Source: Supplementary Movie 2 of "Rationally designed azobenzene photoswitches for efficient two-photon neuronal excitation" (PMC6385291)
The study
The authors make azobenzene photoswitches that attach to an engineered glutamate receptor channel, GluK2-L439C, and carry a glutamate group. Light changes the switch between trans and cis forms to control the channel, which is permeable to calcium. They compare one-photon (1P) and near-infrared two-photon (2P) stimulation.

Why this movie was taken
It is part of the tests in cultured cells. HEK293 (tsA201) cells co-express GluK2-L439C and the calcium sensor R-GECO1 (brighter when calcium rises), and were incubated with the photoswitch MAG2P-slow and with Concanavalin A to inhibit receptor desensitization. Single panel, confocal; the display is false-coloured, apparently from dark (low) to white (high), but no colour scale is given. The sample received two 405 nm (1P) and two 780 nm (2P) scans meant to open channels, each followed by a 514 nm scan meant to close them; each illumination period lasted about 1 min. Methods give one image every 4 s. No clock, stimulus label or scale bar is visible in the two frames checked.

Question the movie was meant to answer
Does calcium signal in these cells change with 1P or 2P illumination, and how does it compare between stimuli and between cells?

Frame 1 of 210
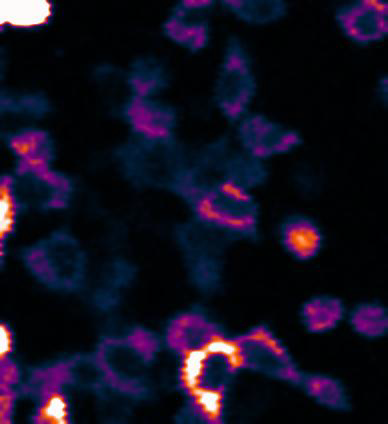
These HEK293 cells are a calcium-sensing test bed for a channel they do not normally rely on, GluK2-L439C. In related tethered switches, the photoswitch bonds to the introduced cysteine, and its cis form brings the attached glutamate into the receptor's binding pocket, which closes around it and pulls the pore open. Calcium then flows down its steep gradient into the cytosol, where R-GECO1 binds it and brightens; pumps should clear it once the channel closes. Concanavalin A keeps occupied receptors from desensitizing, so open channels can sustain the influx. The experiment asks whether 405 nm and 780 nm light can each drive this entry, and whether 514 nm light reverses it.

The cells are presumably at rest, before the first opening scan. Most give weak R-GECO1 signal in a cytoplasmic rim around a dimmer centre, probably the nucleus, so the sensor seems to report mainly cytosolic calcium. A few cells are far brighter, some at the top of the display range. One frame cannot separate more sensor from higher resting calcium, leaky channels or poor health; the compact, rounded bright cell could be stressed. Responses must therefore be judged against each cell's own baseline, and the saturated cells could hide a further rise.

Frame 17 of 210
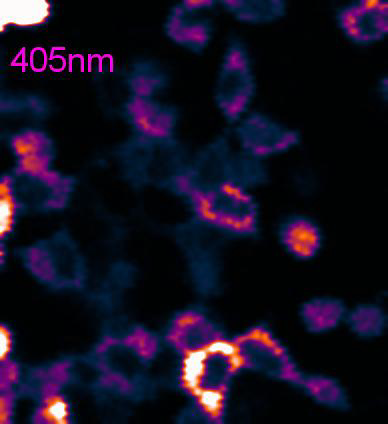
Most cells hold a steady resting calcium level for about a minute, and the first 405 nm period is only now marked, with no clear response yet in most of them. From image to image R-GECO1 flickers around each cell's own level, so calcium leak and pumping are probably balanced and few channels are open. The imaging itself uses 514 nm light, the closing wavelength, so it should also help keep switches trans. The two paired small round cells are the exception: their signal slips down before any stimulus, the right one by about a fifth, so they have no flat baseline. The brightest cells stay bright throughout, which argues against brief calcium spikes but still fits high sensor expression or chronically raised calcium.

The label appeared within the last 8 s, so this is the very start of illumination. Calcium would need enough switches to turn cis for influx to outpace clearance. In purified protein, 405 nm light can itself brighten R-GECO1 about twofold, an effect that decays with a half-life below one second (PMC3586699). No uniform jump is seen here so far, but a partial contribution remains open.

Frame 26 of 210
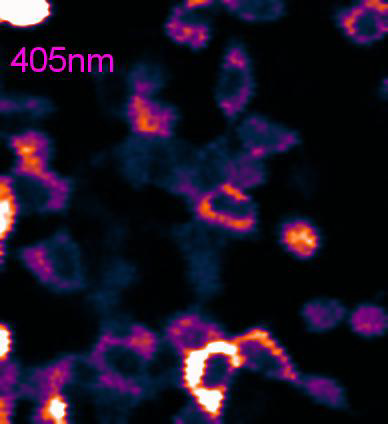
Calcium is rising in most cells about 40 s into the 405 nm period, but the onset and size of the response differ from cell to cell. The elongated cell, the crescent-shaped central cell, the oval cell near the left edge and the lower cell of the left-hand pair brighten within the first 4 to 12 s, and the elongated cell then levels off about a fifth above its baseline. The lower cell of the upper cluster begins after about 12 s and keeps climbing. The dim small cell touching the crescent waits about 24 s, then climbs to roughly one and a half times its starting signal. The right of the paired small round cells also rises late, the compact bright cell only slightly and briefly. The left paired cell keeps sinking, and the top cell of the upper cluster has not risen.

The late climbs probably reflect cis switches accumulating until influx outpaces buffering and pumping, while early responders may carry more surface GluK2-L439C or more switch. Direct brightening of R-GECO1 by 405 nm light should be immediate and similar in every cell, so it cannot explain the late climbers or the non-responders. It could still add to the quick plateaus, and reversal under 514 nm is untested.

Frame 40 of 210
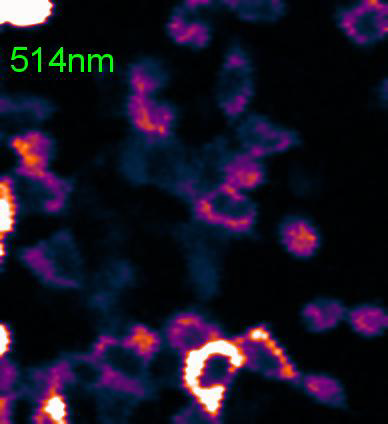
Once 514 nm scanning replaces 405 nm, calcium falls in many cells but not in others, so recovery is cell-specific and incomplete after about 40 s. The crescent-shaped cell and the elongated cell lose half of their rise in roughly 12 to 16 s, and the elongated cell is already back near its starting level. The oval cell near the left edge takes about 30 s, and the upper cluster's lower cell, which peaked at the switch, about 40 s. This fits switches returning to trans and channels closing while pumps clear the calcium already inside. Directly light-activated R-GECO1 should relax within a second or so (PMC3586699), so these slower declines support real calcium clearance. The compact bright cell also dims, but its decline began before the change of light.

The small cell touching the crescent reaches its peak just after the switch and stays raised, as do the curved cell beside the bright ring and the right paired small round cell. The top cell of the upper cluster, which had barely risen under 405 nm, now starts to brighten. Residual open channels, weak extrusion or release from stores could keep these cells up. Bleaching alone cannot explain such opposite directions, so reversal by 514 nm is clear in the prompt cells and unproven in the rest.

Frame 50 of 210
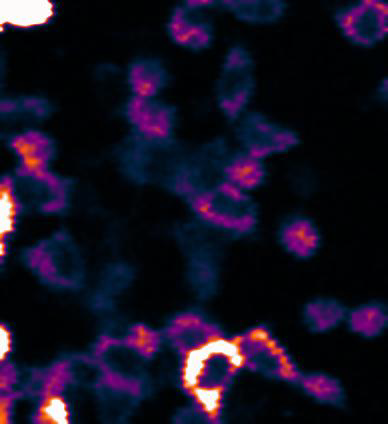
The cells enter the rest period after 514 nm light divided into those already reset and those still holding calcium, with no general rise in the 20 s since the light ended. The upper cluster's lower cell finishes its return to near baseline, and the crescent and elongated cells sit slightly below where they began, so mild bleaching may add to their recovery. The curved cell beside the bright ring has eased a little and lost its brightest patch, and the small cell on the ring's other side also fades. Late clearance by pumps would fit both.

The small cell touching the crescent remains at about twice its starting signal. The top cell of the upper cluster, having climbed through the end of the 514 nm period with a new bright spot, also stays up. Residual open channels, weak extrusion or store release are possible in each. The ring cell is clipped, yet its saturated band widened under 405 nm and is now narrowing, so even it seems to have responded. The absence of a rebound fits switches staying trans, although the 514 nm imaging scans would themselves help hold them there. The next opening stimulus will start from uneven baselines.

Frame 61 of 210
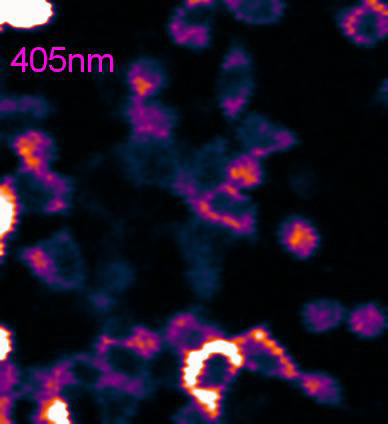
The cells hold an uneven but stable calcium level through the rest of the one-minute pause, and then, in the very first image of the second 405 nm period, most of them brighten together. During the pause R-GECO1 only flickers around each cell's level, which supports switches staying trans and channels mostly closed. The steadily raised small cell touching the crescent seems to have settled at a new balance.

The top cell of the upper cluster jumps by about a quarter, and the crescent cell, its small neighbour, the elongated cell, the oval cell near the left edge, the isolated round cell and both paired small round cells gain roughly 10 to 15%. This exceeds their image-to-image flicker of 2 to 3%. The curved cell beside the ring and the oval cell beyond it barely change. The first 405 nm period gave no such jump in its first image. Leftover cis switches or channels that reopen faster could explain the change. Direct brightening of R-GECO1 by 405 nm light, which would be shared and immediate, is now a serious alternative for this early step. A continued climb that differs between cells, and a decline slower than the sensor's own relaxation, would favour calcium influx.

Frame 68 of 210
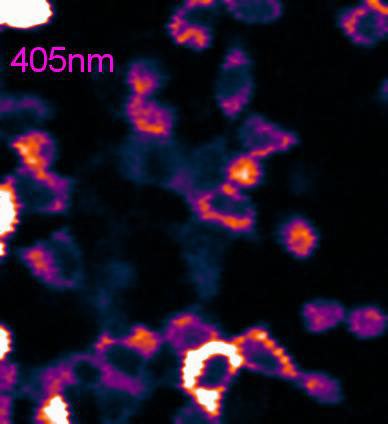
Calcium is now raised in nearly every cell about 30 s into the second 405 nm period, so the opening stimulus works again after the 514 nm reset. The early shared brightening has lasted, and on top of it the cells diverge. The elongated cell and the top cell of the upper cluster hold as plateaus, about a third and a fifth above their rest levels. The small cell touching the crescent keeps climbing to its strongest signal so far, the lower cell of the upper cluster rises again by about 40%, and the tapered cell rises by nearly half. The paired small round cells and the left-hand pair's upper cell also build up, whereas the curved cell by the ring gains only about 5%.

The continuing, cell-specific climbs favour calcium influx through reopening GluK2-L439C. The flat plateaus are less decisive: they could be a quick balance of influx and clearance, or include some direct brightening of R-GECO1 by 405 nm light, and only the return under 514 nm can separate these. The leading cell began from raised calcium, so leftover open channels, weak extrusion or the sensor's steep calcium dependence might exaggerate its response.

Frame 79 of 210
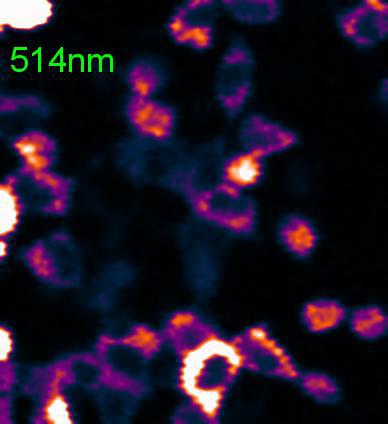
Calcium entry builds through the rest of the second 405 nm period, and within roughly 12 s of the change to 514 nm the cells again divide into those that recover and those that stay raised. The small cell touching the crescent climbs until its centre reaches the top of the display, and the left-hand pair's upper cell gains a very bright patch. Both paired small round cells have risen since the period began, fastest in its last 15 s or so; the left one, which sank in the first cycle, now nearly doubles, and its partner gains about 40%. A first light exposure that leaves a cell silent therefore does not mark it as lacking channels.

The crescent and elongated cells hold their plateaus under 405 nm, then dim over several images once 514 nm begins, as they did in the first cycle. Light-activated R-GECO1 would be expected to relax within about a second, so this slower fall fits channels closing while pumps clear calcium. The small neighbour stays high again, so the difference seems to belong to each cell, perhaps receptor number, switch load or extrusion capacity. Sustained signal beside a dimming cell also argues against a shared optical effect of losing 405 nm light.

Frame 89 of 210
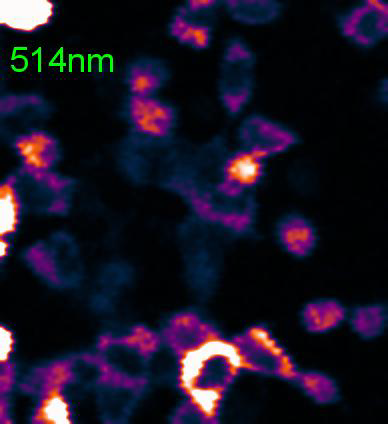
Calcium is now falling in most of the cells that had risen, so the second 514 nm period brings a broader recovery than was visible just after the switch. The crescent, elongated and isolated round cells lose most or all of their rise over 20 to 30 s, and the oval cell near the left edge follows at a similar pace. The left-hand pair's upper cell only slowly loses its very bright patch. Of the paired small round cells, the right one fades early, whereas the left one, the stronger responder, holds for about 30 s before easing. Channels closing as switches return to trans, followed by pumps working through different calcium loads, would explain this staggered decline.

The small cell touching the crescent stays near the top of the display, with only a slightly smaller saturated core, and the curved cell beside the ring remains raised, as does the top cell of the upper cluster. Clipping could hide some of the small cell's fall. The small oval cell beyond the curved cell, which never responded clearly, barely changes while the responders drop, and this argues against uniform bleaching as the main cause.

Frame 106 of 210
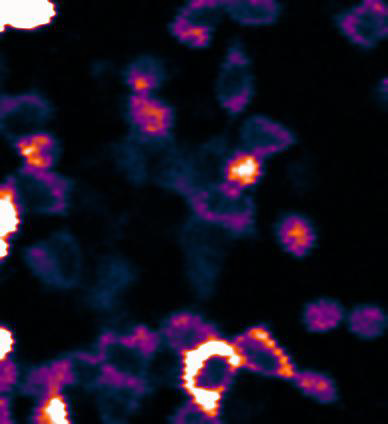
The cells spend the roughly one minute after 514 nm light ends drifting toward lower calcium, with slow late recovery in several and no rebound. The left of the paired small round cells keeps fading and has lost most of its gain under 405 nm, though it still sits a little above its partner. The left-hand pair's upper cell and the lower cell of the upper cluster also ease down gradually. This fits pumps working off a large load after channels have closed.

The small cell touching the crescent stays high with only flicker, and clipping limits what it can show. Since its neighbours are settling, this probably reflects a cell-specific balance of residual influx and extrusion. In the newest image many cells, including the tapered cell, the ring and the oval cell near the left edge, drop together by about 5 to 15%, while the isolated round cell brightens. Such a sudden shared change looks more like a pause or refocus than clearance. The lack of a rebound again fits closed channels with switches trans, helped by 514 nm imaging. The next opening stimulus, presumably 780 nm, will therefore start from changed baselines, and cells near the ceiling will make a poor comparison between 1P and 2P.

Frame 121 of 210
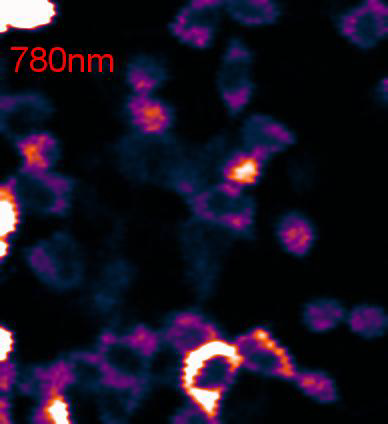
The cells stay near rest for about another minute without stimulation, and the first 780 nm period is only now marked, with no calcium rise yet. Late clearance continues in places: the left-hand pair's upper cell slowly loses its brightest patch, the top cell of the upper cluster loses a small bright spot, and the left of the paired small round cells finally comes down to its partner's level. Some bleaching may add to these slow losses. The small cell touching the crescent stays near the display ceiling, so its calcium balance remains reset upward.

This is the first image of the 780 nm period, so silence here says little about 2P efficacy. A switch must absorb two photons almost together, which confines activation to membrane near the focal plane. Fewer channels per cell may therefore open, probably giving slower or smaller influx. As the label comes on most cells dip together by a few percent rather than jump, unlike at the start of the second 405 nm period. There is thus no sign so far of 780 nm light directly brightening R-GECO1, and the dip itself is probably optical.

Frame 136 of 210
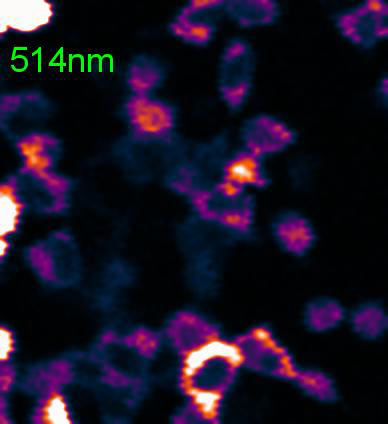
The cells answer 780 nm light with gradual calcium rises in a subset, built up over about a minute of 2P scanning rather than in a jump. R-GECO1 signal grows by roughly a third in the oval cell below the left-hand pair, mostly along its brighter side. It gains about 15 to 20% in the tapered cell, the crescent cell, the left-hand pair's lower cell and the lower cell of the upper cluster. The elongated cell rises slightly less, and slowly here, whereas 405 nm lifted it within seconds. The left-hand pair's upper cell gains only modestly. This fits 2P switching opening fewer GluK2-L439C channels at a time, so influx outpaces clearance more slowly.

The isolated round cell and both paired small round cells barely change or dip, although the pair had answered the second 405 nm period. The small bright cell, the strongest 405 nm responder, does not climb; its saturated core shrinks, though its starting level makes it a poor test. The ring also loses some saturation on one flank, and the curved cell dims. These mixed directions argue against uniform brightening of the sensor, but slight shape or focus changes could contribute to the small losses. The 514 nm period has just begun, so reversal cannot yet be judged.

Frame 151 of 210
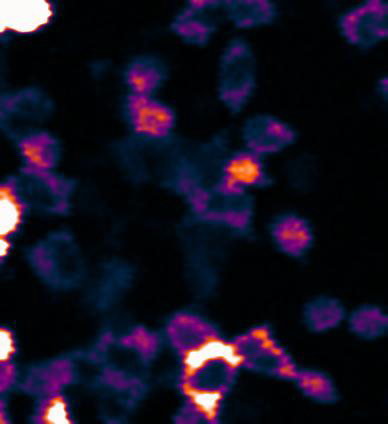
Calcium falls through the one-minute 514 nm period in most cells that had gained signal under 780 nm, so these 2P responses are largely reversible. The crescent, tapered, oval and elongated cells and the left-hand pair's lower cell give back nearly all of their rise, the crescent and elongated cells losing half of it in about 12 s. The left-hand pair's upper cell drops below its earlier level. The lower cell of the upper cluster returns only in part. Switches going back to trans and closing GluK2-L439C, with pumps then clearing a modest calcium load, would explain this.

The small bright cell holds its signal for most of the period and loses its saturated core only near the end. Its calcium balance is therefore not fixed upward as it had seemed. The top cell of the upper cluster brightens slightly while its neighbours fade, as it did in the first 514 nm period.

The isolated round cell and the right of the paired small round cells, which did not respond to 780 nm, barely change, and this argues against uniform bleaching. Some cells end slightly below where they began, so slow bleaching or focus drift may add a little. The 514 nm label has just gone, too recently to test for rebound.

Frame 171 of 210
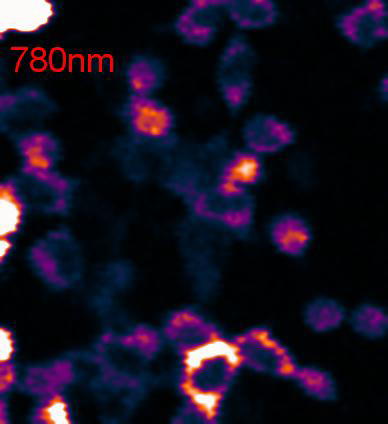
Calcium shows no general rebound for the roughly one minute after 514 nm light ends, then begins rising in a subset of cells within about 8 to 24 s of the second 780 nm period. The oval cell below the left-hand pair again strengthens R-GECO1 signal, most visibly along its brighter side. The crescent cell gains more than a tenth, as do the cell above the ring and the one at the top of the field. The tapered cell, the left-hand pair's cells and the lower upper-cluster cell start more gently. The small bright cell, which faded further during the rest, only flickers back toward the top of the display, so its gain is not yet secure.

This supports renewed opening of GluK2-L439C by 2P switching, with influx starting to outpace clearance, and the main responders are those of the first 780 nm period. The paired small round cells barely change and the top upper-cluster cell does not clearly gain, arguing against uniform sensor brightening. The rises are still small, so flicker or a slight focus shift could contribute; a continued climb would strengthen the case.

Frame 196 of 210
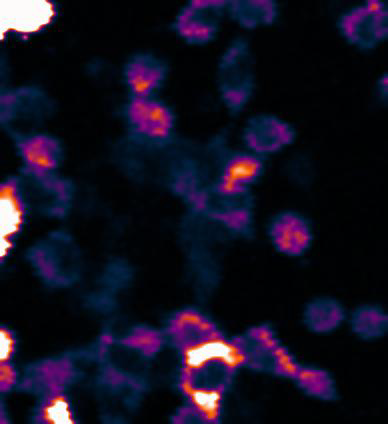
The cells complete a second 2P cycle: calcium keeps climbing in most cells until 780 nm light ends, then falls during a full minute of 514 nm light. The tapered cell gains about a third, the oval cell and the left-hand pair's lower cell nearly as much, and the crescent, elongated and lower upper-cluster cells about a fifth. The small bright cell briefly regains a saturated core. Most of these lose half of their rise within 12 to 16 s of the switch and finish at or below their starting levels; the small bright cell fades too. A climb that continues for a minute and reverses promptly makes flicker an unlikely explanation. Renewed GluK2-L439C opening, followed by closure and calcium clearance, fits best.

The paired small round cells gain only a few percent, although both had responded to 405 nm, so 2P probably opens fewer channels there. The isolated round cell, silent in the first 2P period, now rises. The top cell of the upper cluster brightens late in 780 nm light and stays up, and the cell above the ring brightens only late in the 514 nm period. These delayed rises argue against uniform bleaching, though focus drift could contribute. The 514 nm label has only just gone, so rebound remains untested.

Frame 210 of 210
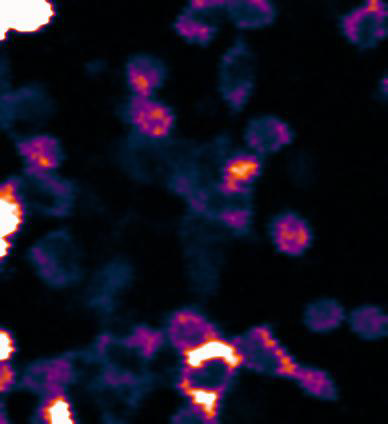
The cells sit near rest for almost a minute after the last 514 nm period, with no calcium rebound, as expected if the switches stay trans and GluK2-L439C stays closed, although 514 nm imaging would also favour closure. The small bright cell touching the crescent keeps a raised R-GECO1 signal without regaining a lasting saturated core, and the paired small round cells stay level. The cell above the ring and the top cell of the upper cluster stay raised with only flicker, so their late rises have not yet cleared.

Over the whole movie, most cells gained calcium under both 405 nm and 780 nm light and at least partly recovered under 514 nm. The 2P rises were mostly smaller and missed some 1P responders, probably because fewer channels opened, but in the crescent and oval cells they were of similar size relative to the preceding rest level. Because 2P always came second, fatigue, bleaching or changed baselines could also contribute. Clipped cells remain hard to read, and cells lacking the switch would be needed to exclude direct light effects.

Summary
HEK293 cells let calcium in when light opens GluK2-L439C, and R-GECO1 reports the balance between influx and clearance. In related switches, the cis form brings the tethered glutamate into the binding pocket (PMC4735401). Concanavalin A limits desensitization, so entry can persist. Most cells rested at steady but uneven calcium levels for the first minute. The first 405 nm period (from about 60 s) raised calcium in most cells, within 4–12 s in some and after 24 s or more in others. Under 514 nm light the fast responders halved their rise in 12–16 s, while others stayed raised. The second 405 nm period (from about 240 s) began with a shared jump and then a cell-specific climb, strongest in the small cell touching the crescent, and 514 nm light brought a staggered decline. A small shared drop at about 420 s suggests a pause or refocus, so later times may be longer than counted. The first 780 nm period (from about 480 s) gave slower rises in a subset, and the second (from about 660 s) in most cells; both largely reversed under 514 nm. No general rebound followed, and the cells ended near uneven resting levels at about 836 s.

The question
The movie answers this partly. Calcium changes under both stimuli: 405 nm raises it in most cells (frames 26, 68, 79), 780 nm does so more slowly and mostly less (frames 136, 171), and 514 nm reverses much of both (frames 89, 151, 196). On the uncalibrated display scale, 15 and 18 of 20 cells gained over 10% in the two 405 nm periods, against 7 and 15 in the two 780 nm periods. Cells differ: the paired small round cells answered 405 nm but barely 780 nm, whereas the crescent and oval cells rose by similar fractions under both. Direct brightening of R-GECO1 by 405 nm light decays within about a second in purified protein (PMC3586699), too fast for the declines seen here, but it could add to the quick jump at the second 405 nm onset. The 1P and 2P strengths cannot be ranked securely, because 2P always came second, baselines shifted, some cells were clipped and focus may have changed. Cells without switch, and reversed stimulus order, are needed.

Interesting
First, the small cell touching the crescent began very dim, roughly doubled and stayed raised after the first cycle (frame 50) and climbed further in the second (frame 89). It may keep channels open, extrude calcium poorly or release stores. The stepwise rise is clear, the cause unknown. Calcium removal or a GluK2 blocker during the plateau would test influx; emptying stores with thapsigargin beforehand would test release.

Second, the top cell of the upper cluster often brightened out of step with its neighbours, rising during the first 514 nm period (frames 40 to 50) and staying up after the last 780 nm period while others recovered (frame 196). Delayed store release or weak clearance is possible, but focus drift could contribute; confidence is moderate for the timing and low for the cause. Store depletion and a calcium-insensitive reference marker would separate these.

Third, the tapered cell lost its point and became rounder, mostly from the first 780 nm period onward (frames 120 to 180), and the crescent's bright arc broke up. Repeated calcium loading or light stress might make cells retract, though slow drift could mimic it. I am moderately sure of the shape change only. Z-stacks with a membrane dye, with and without switch or external calcium, would test this.

